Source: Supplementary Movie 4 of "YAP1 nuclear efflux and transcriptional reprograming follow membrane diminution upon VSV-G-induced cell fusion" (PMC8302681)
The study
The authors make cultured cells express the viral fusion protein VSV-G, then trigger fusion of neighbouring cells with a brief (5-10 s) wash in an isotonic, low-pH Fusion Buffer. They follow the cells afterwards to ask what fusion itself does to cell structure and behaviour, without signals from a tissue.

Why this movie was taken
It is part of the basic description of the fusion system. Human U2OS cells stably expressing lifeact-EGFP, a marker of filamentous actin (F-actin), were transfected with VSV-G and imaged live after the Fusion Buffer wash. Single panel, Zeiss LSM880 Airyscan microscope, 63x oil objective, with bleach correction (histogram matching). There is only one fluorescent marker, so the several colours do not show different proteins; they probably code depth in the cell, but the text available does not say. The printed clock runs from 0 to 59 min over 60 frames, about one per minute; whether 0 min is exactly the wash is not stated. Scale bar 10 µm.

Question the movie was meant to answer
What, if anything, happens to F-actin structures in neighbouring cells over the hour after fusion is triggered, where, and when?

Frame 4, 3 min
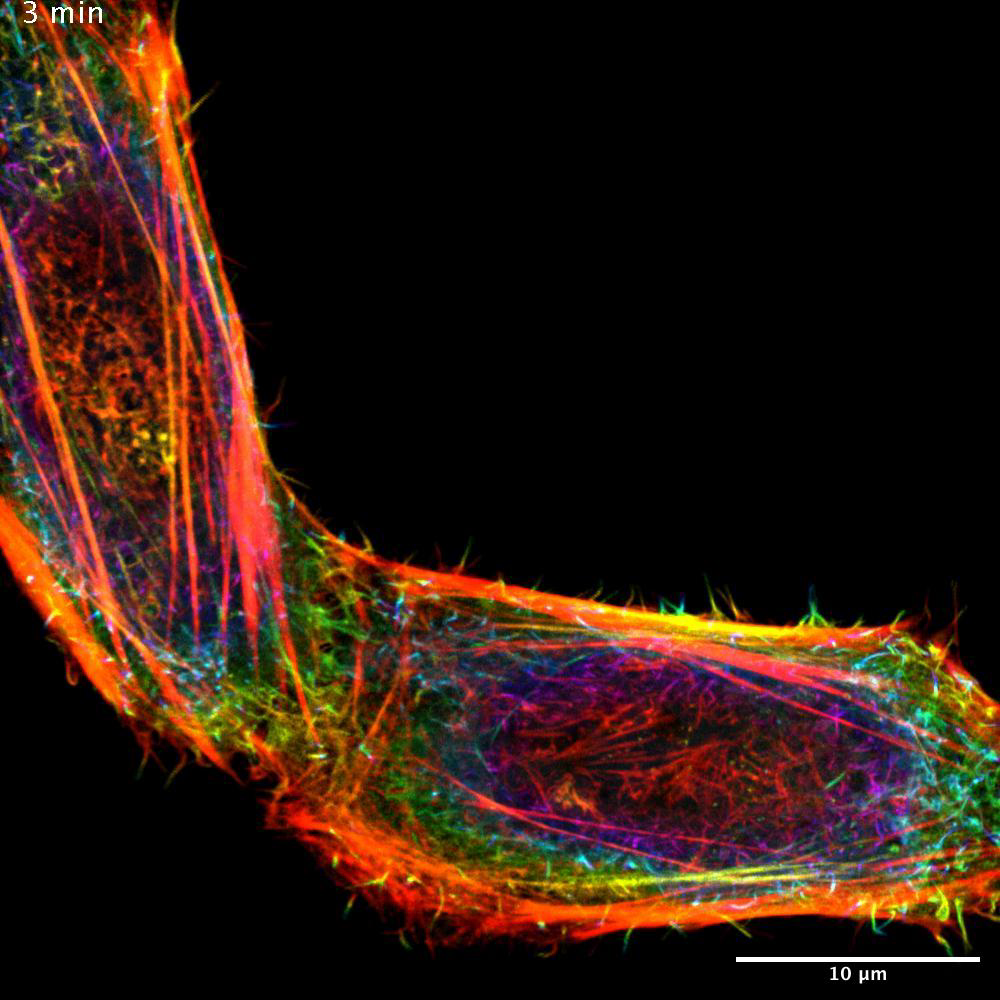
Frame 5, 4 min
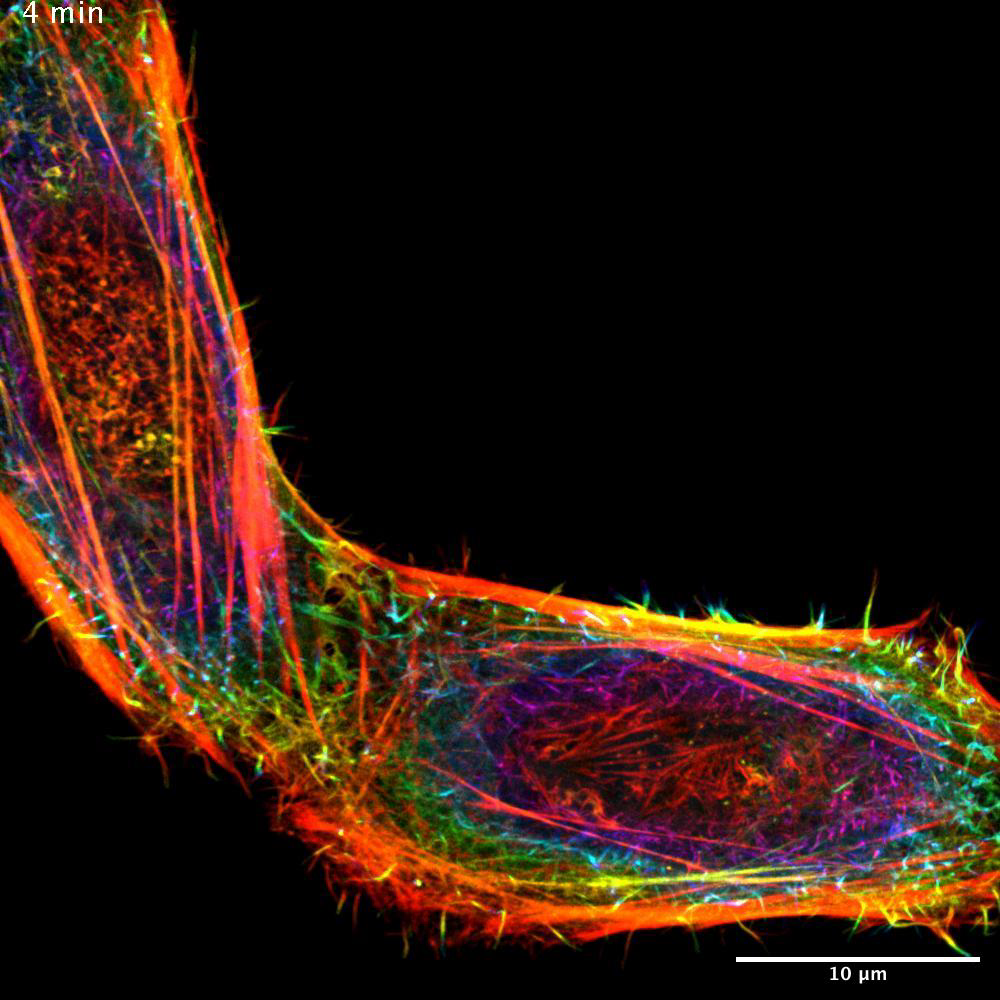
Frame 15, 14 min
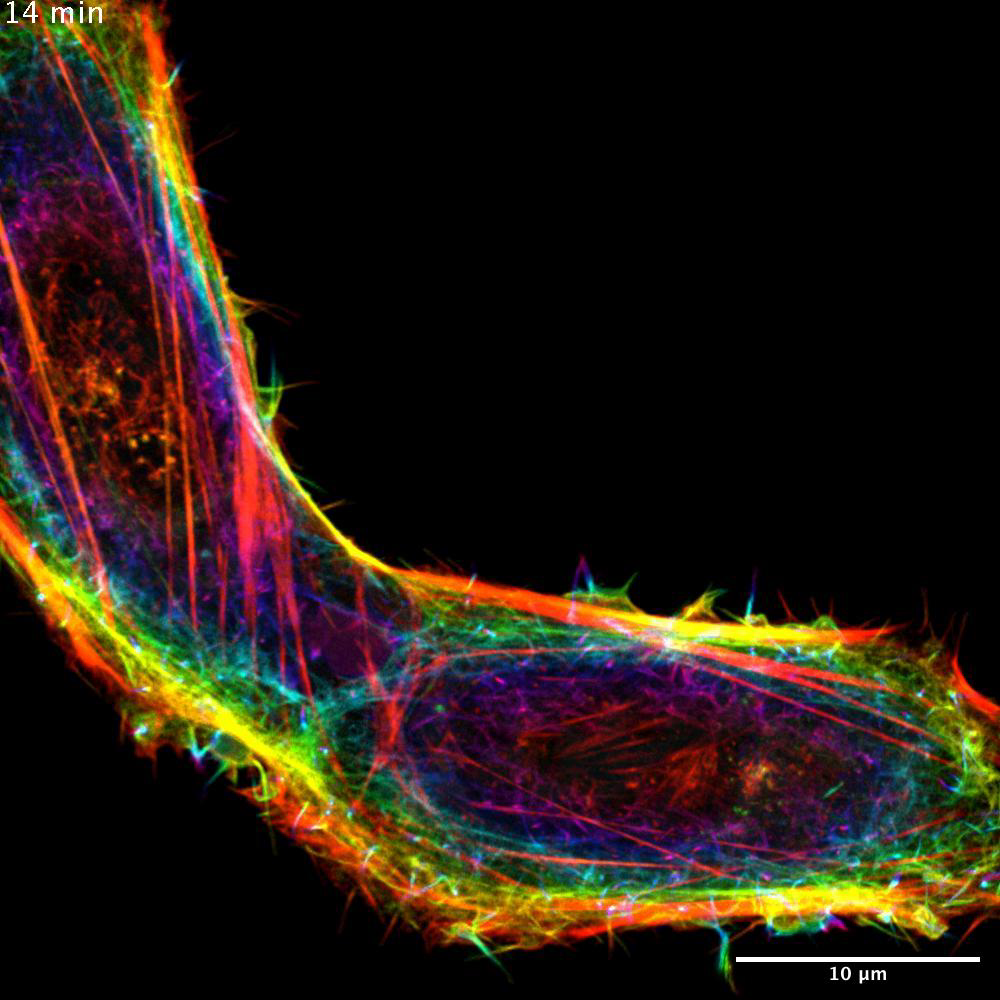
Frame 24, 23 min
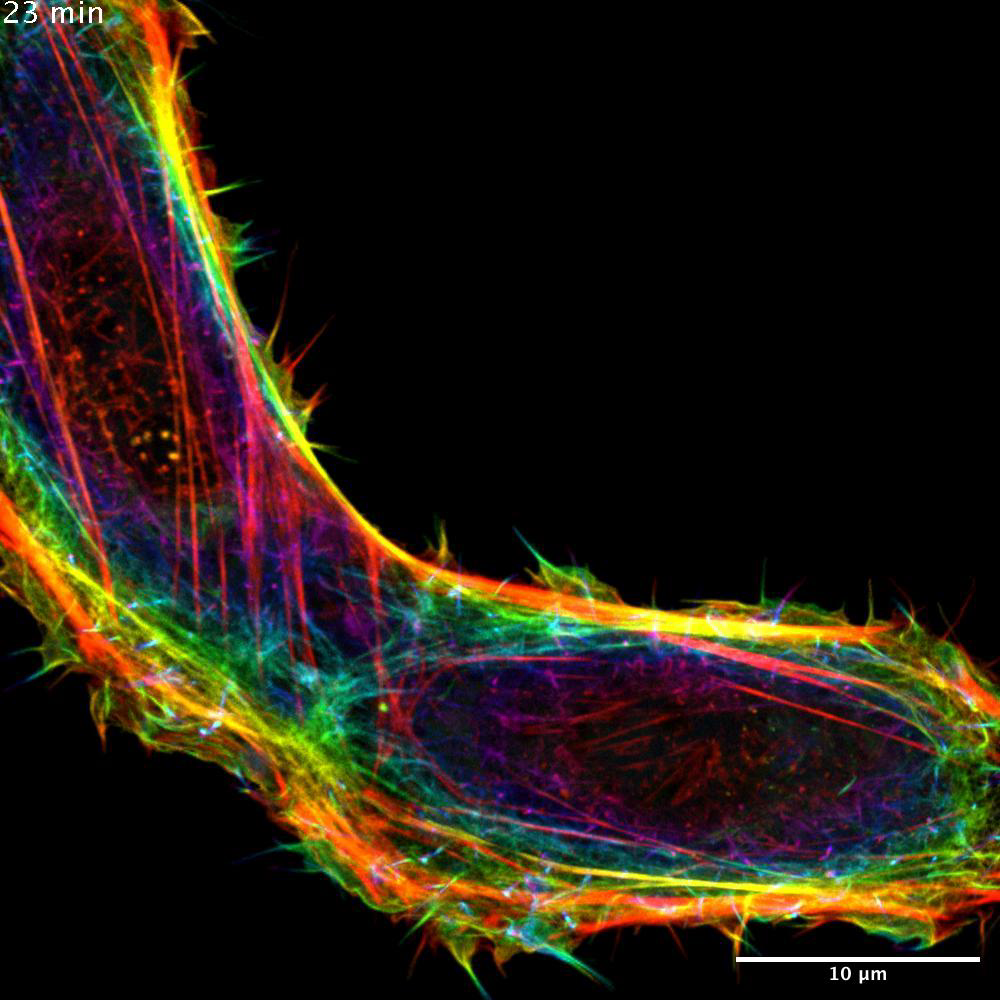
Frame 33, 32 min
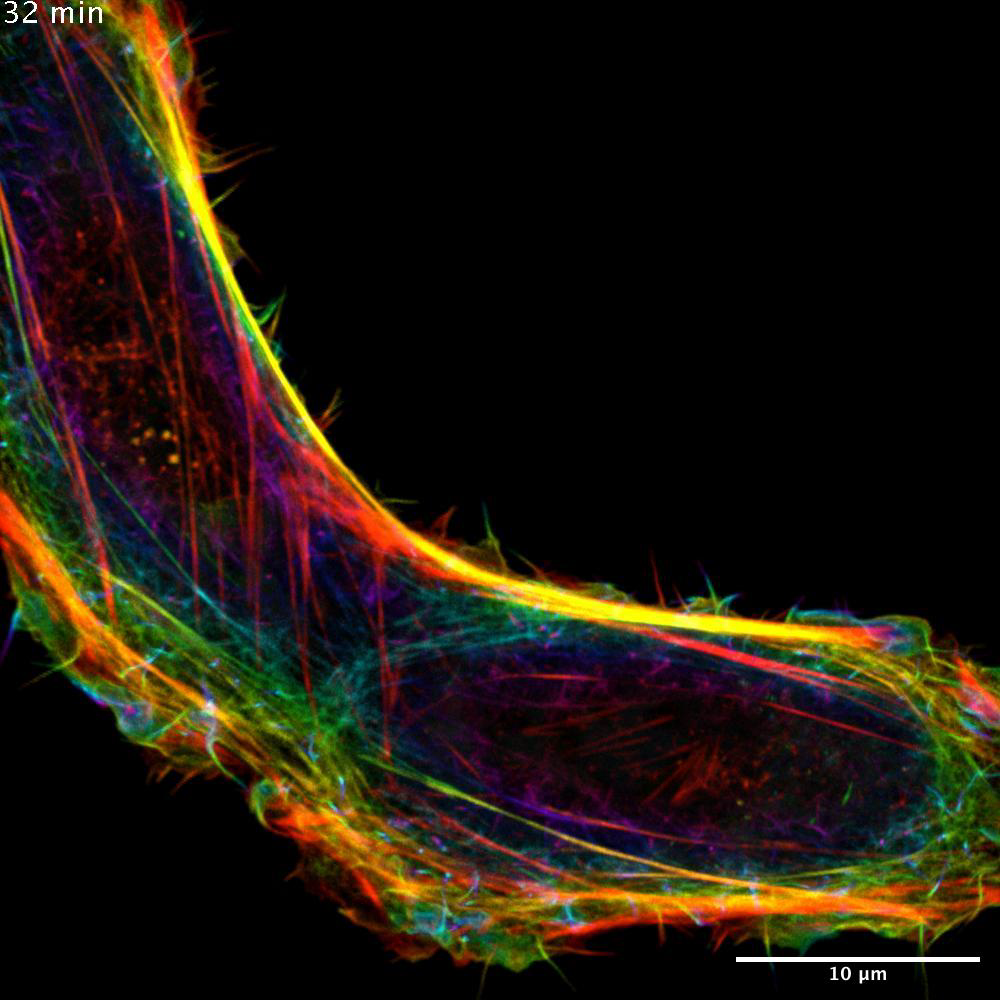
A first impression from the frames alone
The edge starts to advance when its actin bundle changes depth class, and the change spreads along the lower cell's edge. Seen: the corner cable takes a different depth-like signal first on the upper-cell side (by about 8-10 min). The changed stretch then lengthens past the corner, and the segment of lower-cell edge still in the original class shrinks until it is gone by about 28-30 min. On the kymograph line, the edge bundle thins and dips slightly inward before about 14 min. It switches class at about 15 min, and the sustained outward advance begins there at almost the same time. Inference: if the signal codes depth, the bundle may be released from ventral anchorage and become suspended, so that tension can move it. Local unpeeling of adhesions would then explain the unexplained lag after boundary clearance. Caution: much of the upper cell's edge changes class in the same period, so general thickening or a z-offset could contribute.

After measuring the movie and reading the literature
Fused cells' edge changes depth before it advances
In one pair of fused cells, the inward corner fills out only after the actin at the cell edge has changed to a higher depth colour, and over part of the edge this seems to be a higher cable crossing a low bundle rather than the low bundle lifting off.

What could not be tested comes first: there are no raw stacks, adhesion marker or myosin signal, so bundle height, release and tension remain inferences, from one cell pair.

Two fusing U2OS cells meet at an inward corner that fills out over the hour. The reader saw the edge bundle change depth colour, the change spread along the lower cell, and the edge start to move as it changed, and proposed that the bundle peels off the substrate.

Colour is depth; that red is the coverslip side is inferred from the red subnuclear fibres. The spread is real: the corner turns yellow at frames 7-10, the lower cell's red stretch at frames 22-29, and outward motion also spreads from the corner. My first edge trace said the edge moved before the colour at 120-128 degrees. An overlay showed that trace riding on ruffles. Measured on the bundle body, colour change precedes a 0.4 µm advance in 19 of 21 rays, the other two lying within a minute; a second threshold gives 19, one tie and one reversal. So the order supports the reader, but the near-coincidence does not generalise: the lag is usually 5-12 minutes, longer far from the corner. At 0.2 µm, rays 126 and 128 move 4-5 minutes before the switch. A stretch further right is yellow throughout yet hardly moves. In the corner, the early change is confounded by a field-wide colour shift.

Whether the red bundle itself rises is less clear. In 5 of 14 rays (114-122 degrees) a higher green strand can be traced from inside the red bundle outward across it; at 104-112 degrees this is by eye only, since the tracer failed. Red returns to at least 70% of its old zone in 6 of 14 rays (104-114), to 28-42% in five and to 14% or less in three. Only one ray passes both tests. I therefore favour a higher cable overtaking a low bundle on part of the lower cell, at about 50%, with true rising at about 25% and new assembly at about 15%; near the corner rising is not excluded.

The paper reports neither; Supplementary Fig. 2 shows three greyscale frames of this movie and marks filopodia and the interface. None of four other movies opened has actin or depth colour; two show notches filling out by eye. Cables pulling concave or suspended edges forward are known. What is left as new is the setting and the colour-before-advance order.

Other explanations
1. The same bundle is released and rises (the reader's reading), about 25%. For: colour change comes before motion in 19 of 21 rays; red does not return at 126-130 deg, and only partly at 116-124 deg; no low bundle is resolved in the corner. Against: separate strand in 5 rays and persisting red in 6 rays; a stretch yellow from the start hardly moves. No adhesion marker.
2. A new higher bundle assembles along the edge while the low one fades or persists, about 15%. For: the strand is diffuse before frame 18 and brightens; the 104-112 deg trace shows no clear translation. Against: outward track at 114-122 deg.
3. Whole-field Z shift, change in cell height or bleach correction as sole cause, about 10%; a contributor to the early corner change. For: whole-field G/R rises 0.53 to 0.78 (frames 5-31), then falls to 0.69; bottom, left and upper edges shift at frames 8-25 and partly return; frame 19 is a brightness outlier. Against: the lower-cell segment stays red through that rise and changes only at 22-29.
4. Saturation making bright orange look yellow: contributor; unsaturated pixels show the same switch.

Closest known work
Nearest: PMC4309897 (passages read): contractile actin cables carry a suspended epithelial edge across non-adherent gaps. Same: a cable advancing a concave edge without adhesion beneath. Differs: multicellular, patterned gaps, hours, no fusion.
PMC10482382 (passages read): actin cables form at concave fronts and pull them forward; MDCK colonies, no fusion.
PMC8391736 (passages read): U2OS concave arcs bridging passivated areas; same cell line, no fusion.
PMC4714978 (abstract only): arcs fuse laterally into ventral stress fibres; centripetal.
PMC7244324 (abstract only): actin drives fusion by another viral fusogen.
Left as new: the setting (a just-fused pair) and the order, edge actin changing depth colour before the edge advances, with a possible crossing of a low bundle.

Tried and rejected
Edge traces in checks were contaminated by filopodia and ruffles; the 'motion first' result from a check is withdrawn after checks. The fixed-window red centroid is biased by its window; the inner border of red-only signal at 119-122 deg moved about 18-30 px, against a fully stationary bundle there. Valley index in a check was ill-defined (it includes the dark edge flank) and is not used. Cumulative phase correlation in subnuclear and bottom regions ran away; upper-cell region used for drift. Whole-field Z offset as sole cause rejected for the lower-cell segment.

